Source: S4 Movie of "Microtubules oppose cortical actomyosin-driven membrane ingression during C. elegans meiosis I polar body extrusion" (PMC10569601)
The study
The authors use live spinning disk confocal imaging of C. elegans oocytes to study how kinetochore proteins, microtubules and cortical actomyosin act during meiosis I polar body extrusion.

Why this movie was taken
It compares microtubules near the oocyte surface across conditions during meiosis I anaphase B. Oocytes were dissected out of the worm (ex utero). Cyan: GFP::TBB-2 (β-tubulin, microtubules). Magenta: mCherry::H2B (histone, chromosomes). Each image merges a projection of the five surface-most planes with a projection of five internal planes containing most of the oocyte chromosomes; planes are 1 µm apart. Ten labelled panels: row 1, control, knl-1(RNAi), bub-1(RNAi); row 2, cls-2(or1948) null mutant, klp-7(RNAi), zyg-9(RNAi); row 3, nocodazole (microtubule-destabilising drug), cls-2; klp-7(RNAi), cls-2; zyg-9(RNAi); row 4, taxol (microtubule-stabilising drug). Clips differ in length, and a panel is black once its clip has ended. The methods give 10 s between ex utero time points; no clock or scale bar is visible in the frames supplied.

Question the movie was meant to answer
How do the amount and arrangement of microtubules near the oocyte surface compare between conditions during anaphase B?

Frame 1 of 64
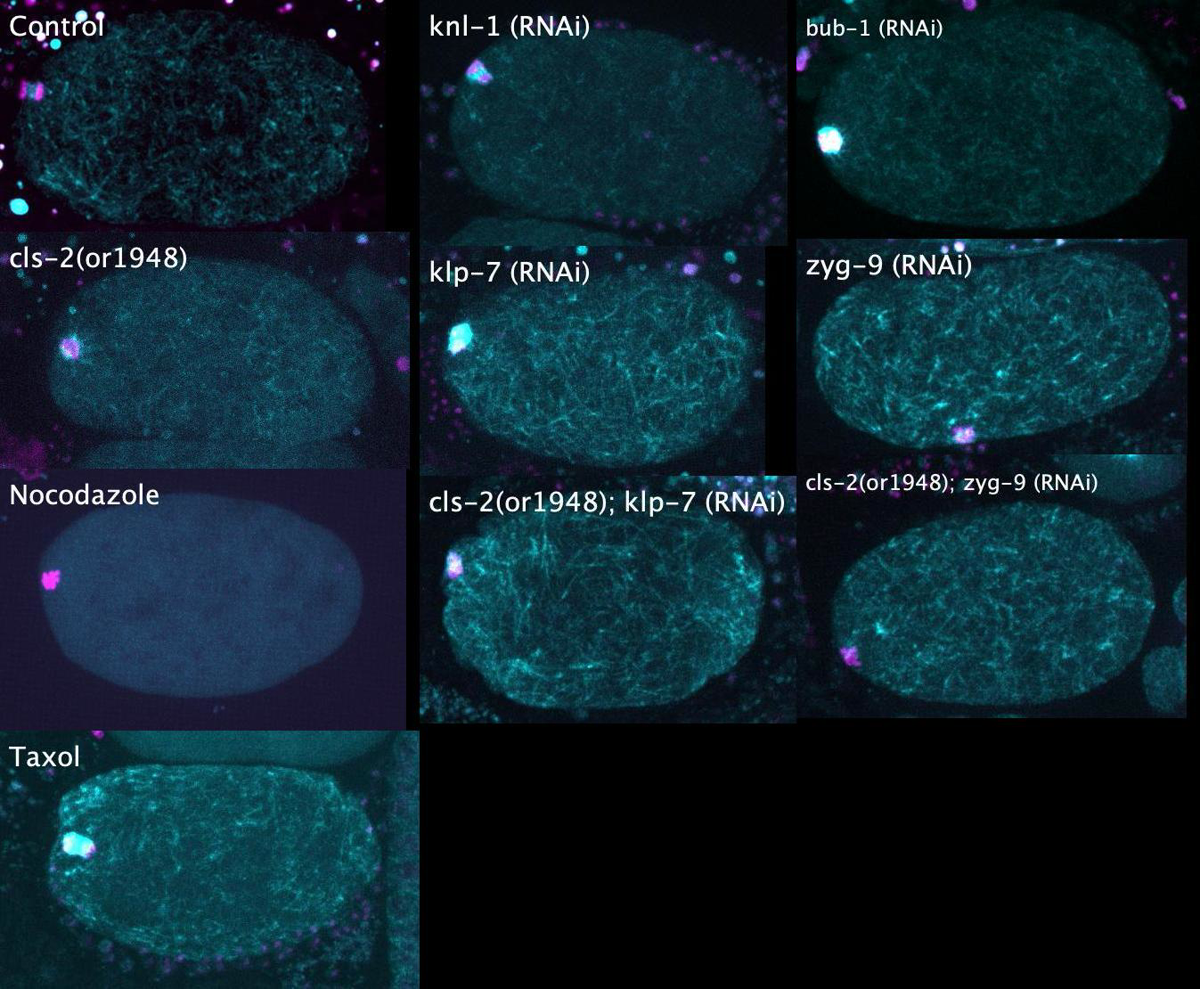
Each panel shows a C. elegans oocyte in meiosis I, when half the chromosomes must be discarded into a small polar body. The oocyte lacks centrosomes, so its small spindle assembles around the chromosomes and works against the cortex. In anaphase B, microtubules between the chromosome sets normally elongate to drive them apart, while actomyosin shapes the membrane for extrusion. A separate microtubule network lies beneath the oocyte surface. The perturbations probe its control: CLS-2 (CLASP) stabilizes microtubules, KLP-7 (MCAK) depolymerizes them, ZYG-9 is an XMAP215-family regulator, and KNL-1 and BUB-1 are kinetochore proteins, with BUB-1 acting upstream of CLS-2 at kinetochores in other work.

The control is already in anaphase, with two histone masses flanking spindle tubulin and a fine surface meshwork across the oocyte. Filaments are fainter after knl-1 or bub-1 knockdown and sparse in cls-2 mutants. They look longer or more bundled without KLP-7, and form bright short bundles without ZYG-9. Both double-perturbed oocytes retain clear filaments, so losing CLS-2 does not preclude a network. Nocodazole leaves diffuse tubulin and clustered chromosomes without an evident spindle; taxol yields dense peripheral bundles, especially near the spindle. Filament texture is safer to compare than brightness, since background differs between panels.

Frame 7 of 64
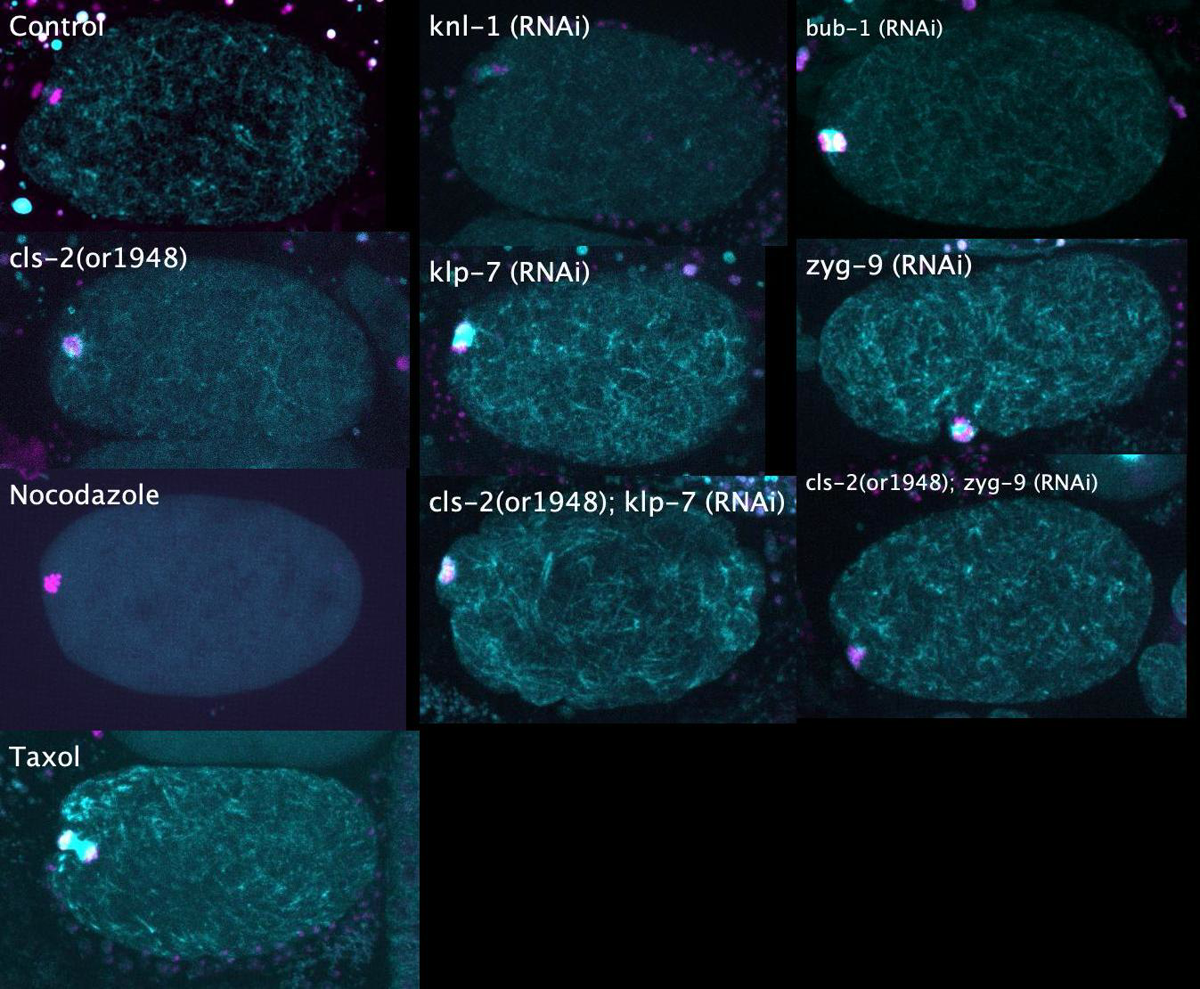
The oocytes are entering the phase of chromosome separation and cortical contraction, probably over about one minute. The control's two chromosome sets move farther apart while tubulin between them fades. The knl-1 knockdown also separates its sets, along a dimmer, elongated spindle, and the taxol oocyte stretches its spindle into a bright dumbbell, so stabilised microtubules do not prevent early separation. The cls-2 mutant keeps one rounded chromosome cluster, consistent with CLASP's known role in building the anaphase central spindle. Nocodazole-treated chromosomes also stay together.

Surface filaments change position between successive images, yet each condition keeps its own texture, suggesting continual turnover or movement around a maintained balance of assembly and disassembly. The cls-2; klp-7 oocyte still carries long, curved bundles, probably because losing the depolymerase offsets losing the stabiliser.

The zyg-9 and cls-2; klp-7 oocytes develop deeper surface folds, whereas nocodazole leaves a smooth outline. Actomyosin contraction probably makes these folds, but it is unlabelled here.

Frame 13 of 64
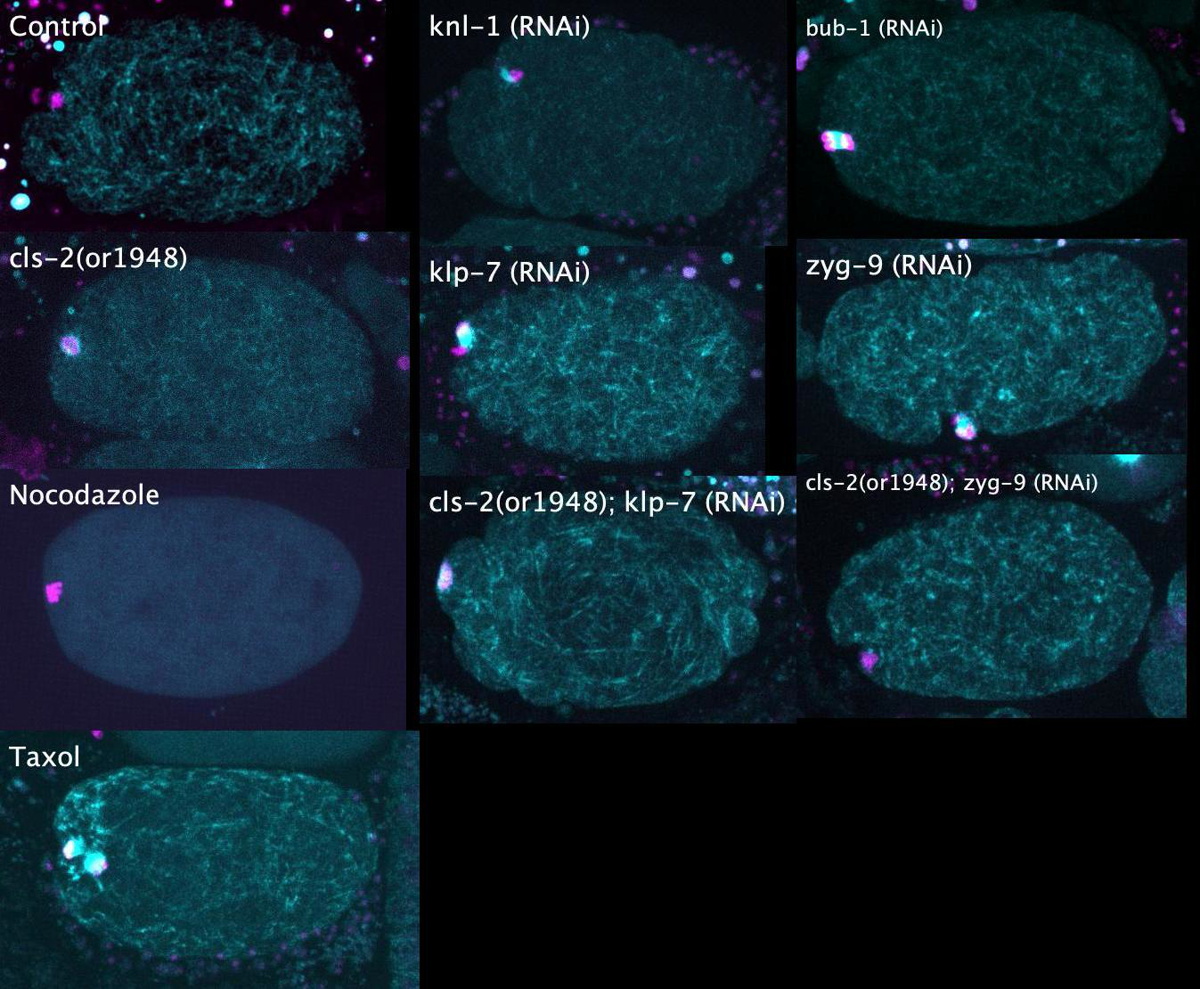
Anaphase now advances in several oocytes while the cortex contracts, over about a minute if each frame is one time point. After bub-1 or klp-7 knockdown, histone sets flank a bright tubulin band, so these knockdowns do not block early separation. Without ZYG-9, a small deep histone mass parts incompletely from a larger outer one beside a deep infolding, in line with the extensive segregation defects known after ZYG-9 knockdown (PMC7328010). Taxol's dumbbell pinches into two tubulin-rich masses, each carrying its histone set, while the nocodazole, cls-2 and both double-perturbed oocytes keep single chromosome clusters. In the knl-1 knockdown, the inner set and its tubulin stay bright while the outer set disappears, most likely by leaving the imaged planes, since the two sets were already distinct.

The control and knl-1 surfaces become more lobed near the chromosomes, probably through actomyosin contraction. The nocodazole oocyte stays smooth and filament-free.

Surface networks still rearrange without losing their differences. In cls-2; klp-7, long bundles curve around the middle of the imaged surface, perhaps aligned by cortical or cytoplasmic flow, whereas cls-2; zyg-9 keeps short, scattered clumps.

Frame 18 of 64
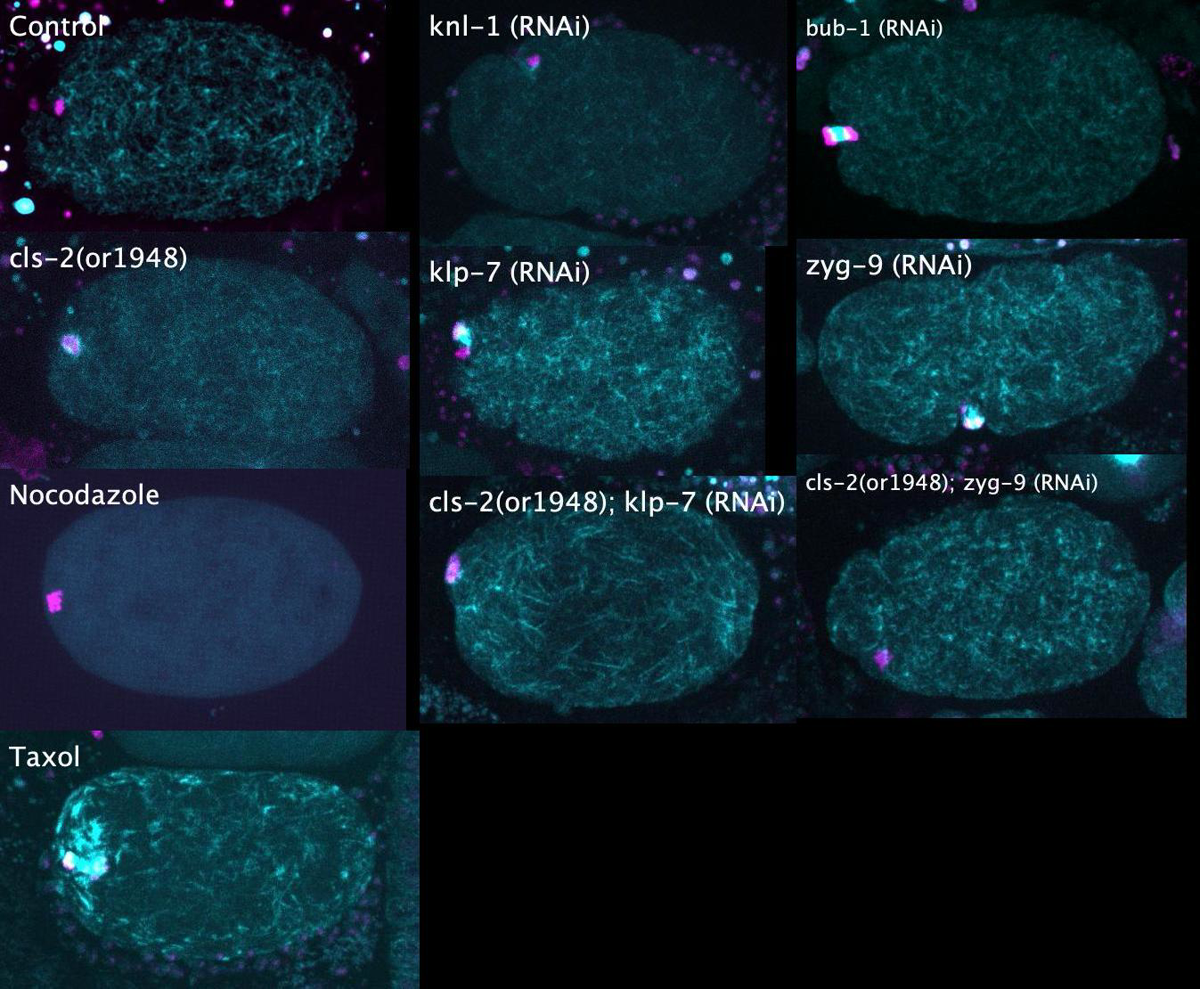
The contracting oocytes are now remodelling their surfaces and microtubule networks together. Without CLS-2 and KLP-7, the lobes opposite the chromosomes flatten while bundles there become straighter and denser and the middle of the network begins to thin, so these folds are reversible. Relaxing actomyosin tension or cytoplasmic flow may realign the bundles. In the klp-7 knockdown the flank becomes scalloped, as expected if its cortex is now contracting. In zyg-9 knockdown, short clumps give way to longer filaments, and one star-like cluster persists near the spindle. The cls-2; zyg-9 oocyte forms a lobe beside its chromosomes, with tubulin briefly enriched along the fold, yet the chromosomes stay in one cluster.

The knl-1 spindle stretches into a thin tubulin bridge as the outer histone set returns to view, then dims. The control sets are now about two-thirds farther apart than at the start, with almost no tubulin visible between them. In taxol, bundles accumulate around the spindle and tubulin again fills the space between the two histone sets. The sets stay apart, but the inner one loosens into separate pieces, perhaps pulled apart or crowded by the stabilised bundles.

Nocodazole remains smooth and filament-free, and the cls-2 cluster remains unseparated.

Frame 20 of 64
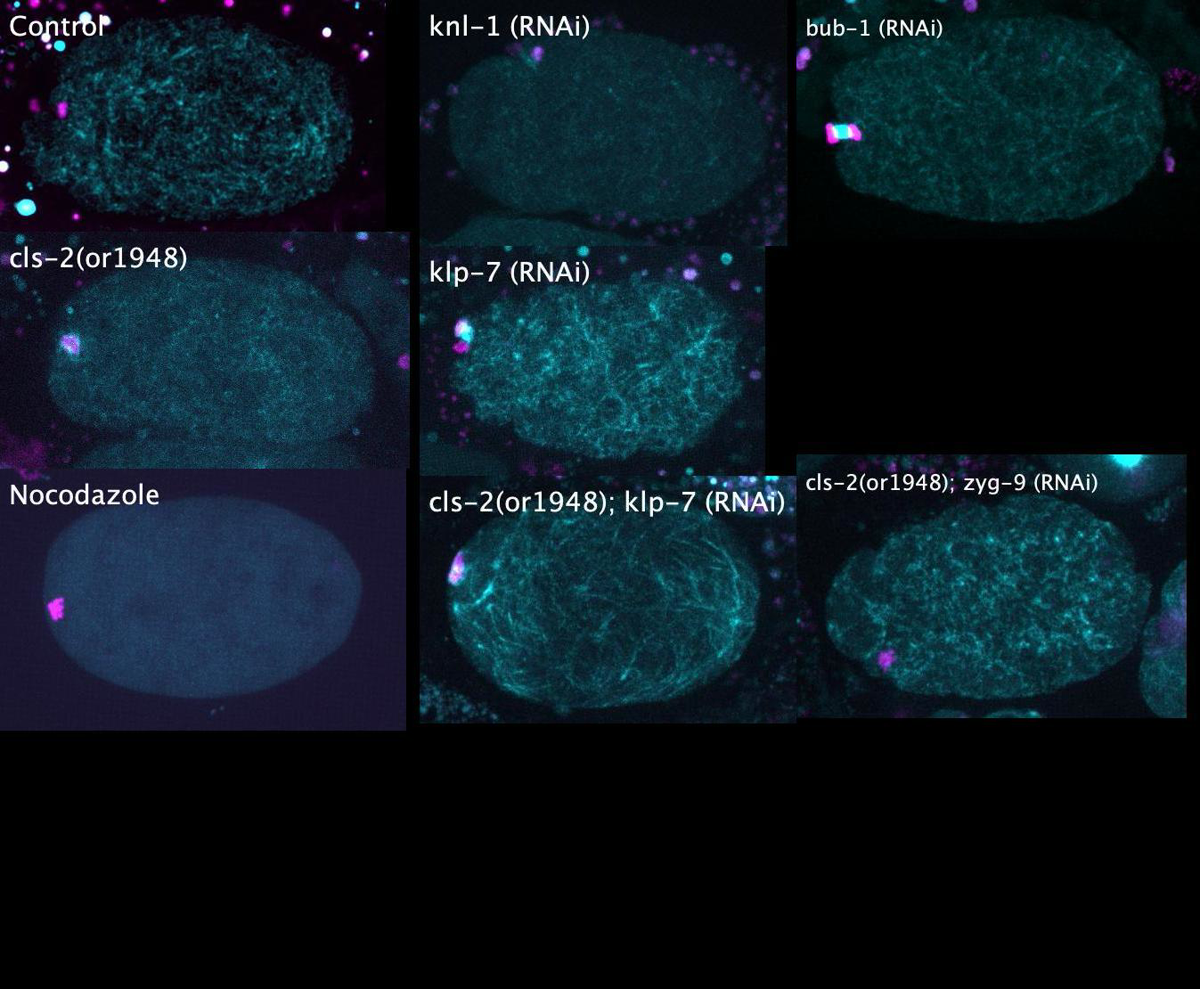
The most active remodelling over roughly 20 seconds is in the cls-2; klp-7 oocyte, whose bundles turn from fairly straight arrays into long arcs around a sparser middle, while its outline stays rounded. Moving whole bundles is the likelier explanation, since cortical or cytoplasmic flow could sweep and bend them this fast, but new growth cannot be excluded without tracking filament ends. These long polymers persist without CLS-2, whereas the cls-2 single mutant still shows only sparse, faint filaments, strengthening the case that KLP-7 depolymerisation limits the network when CLASP is missing.

The klp-7 oocyte also shows longer, clearer filaments crossing its surface, and the bub-1 spindle keeps its tubulin band as its chromosome sets edge apart. The cls-2; zyg-9 network remains clumped, and its lobe persists.

The nocodazole chromosomes creep slightly along the cortex as one cluster, probably carried passively. The zyg-9 and taxol clips have ended; taxol's bundles stayed concentrated around the spindle in its last images.

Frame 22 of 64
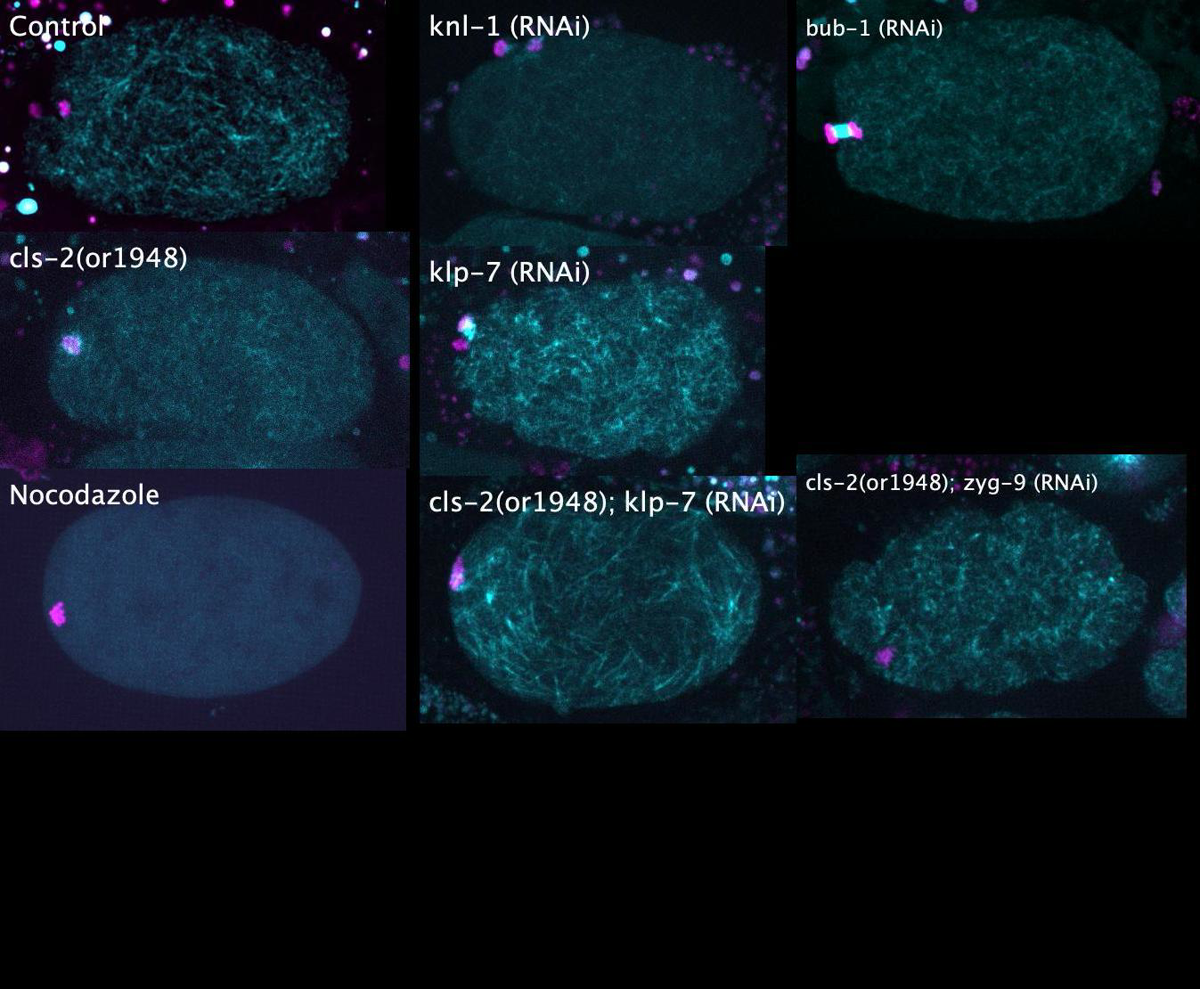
The cls-2; zyg-9 oocyte contracts more broadly: the cleft beside its chromosomes deepens, then shallower lobes appear around much of its outline. Actomyosin pulling on a cortex with little resistance probably makes these folds. At the last step its chromosomes and its neighbours also dim together, so the focal depth probably shifted and exaggerates the change. The chromosomes stay in one cluster and tubulin remains in short clumps, so this cortical deformation does not separate chromosomes or gather the network into long bundles.

In cls-2; klp-7, the filaments hold their arrangement, dense toward the chromosome end and the opposite end around a sparse middle. Single filaments still change position, so turnover or sustained flow must maintain the pattern. Its chromosomes remain one cluster, and the tubulin overlapping them weakens, perhaps as the spindle shrinks or tilts.

The bub-1 spindle lengthens slightly around its persistent tubulin band. The knl-1 oocyte now shows two distinct histone sets at its cortex, continuous with those that flanked its tubulin bridge, and little tubulin is left between them. Nocodazole and cls-2 surfaces are unchanged.

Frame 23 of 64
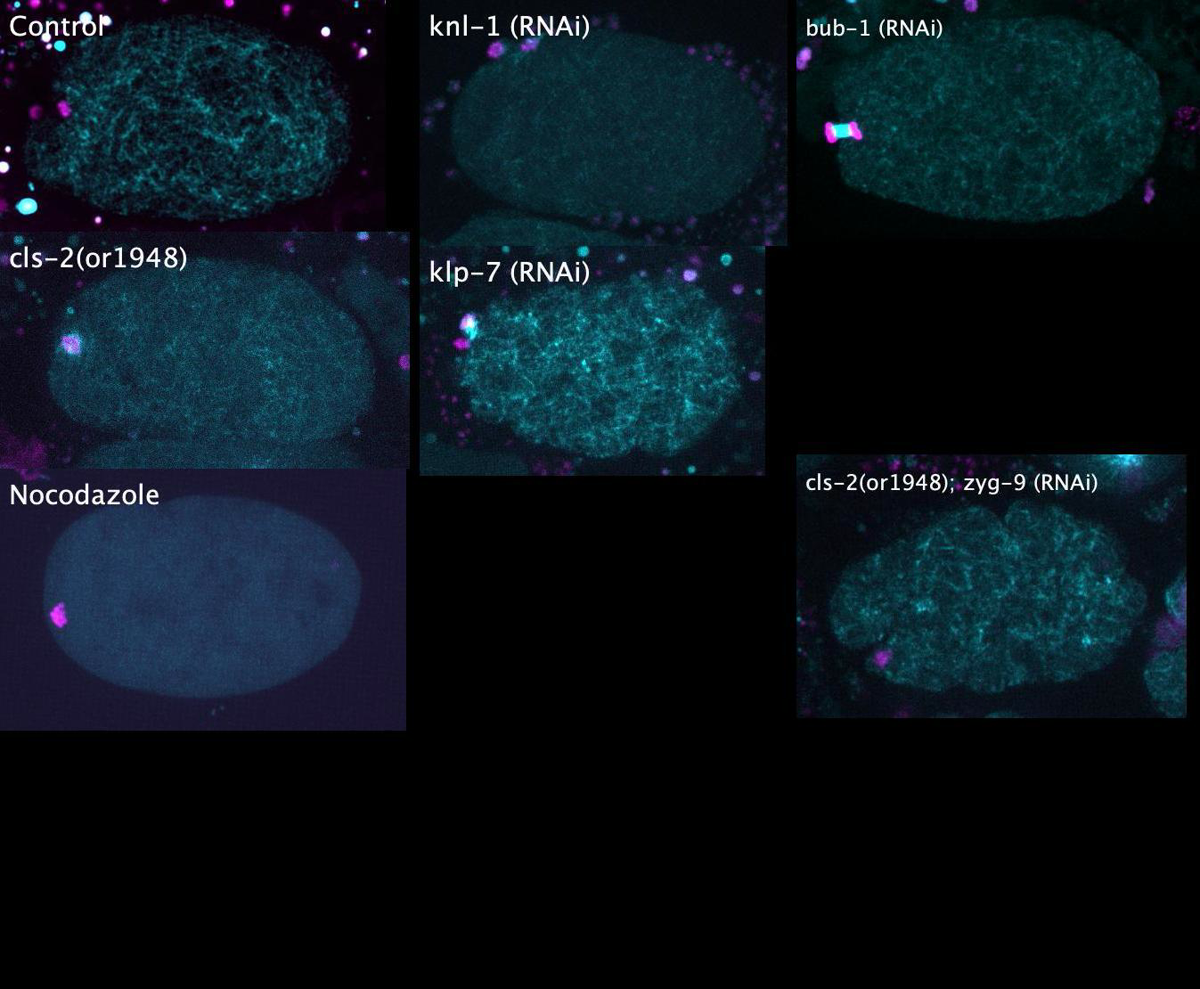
The surviving oocytes mostly hold their states over this step, probably about 10 seconds, while their surface filaments keep rearranging. Without KLP-7, the network looks more matted, with short segments and bright foci where longer strands were clearer before. Those long strands may therefore be transient, through turnover or movement out of the imaged planes. The network stays dense, as expected if less tubulin is lost to depolymerisation. The control filaments also shift while keeping a fine, extensive meshwork.

In cls-2; zyg-9, the lobes persist and a notch opposite the chromosome side looks sharper. Its chromosomes dim further, so a continuing change in focal depth could produce this as readily as continued contraction. Its filaments look somewhat more distinct between the clumps, but its chromosomes remain one cluster.

The bub-1 spindle still holds its tubulin band between separated sets. The cls-2 and nocodazole clusters are unchanged, the latter without surface filaments. The cls-2; klp-7 clip has ended, so whether the sparse middle of its network would have refilled is unknown.

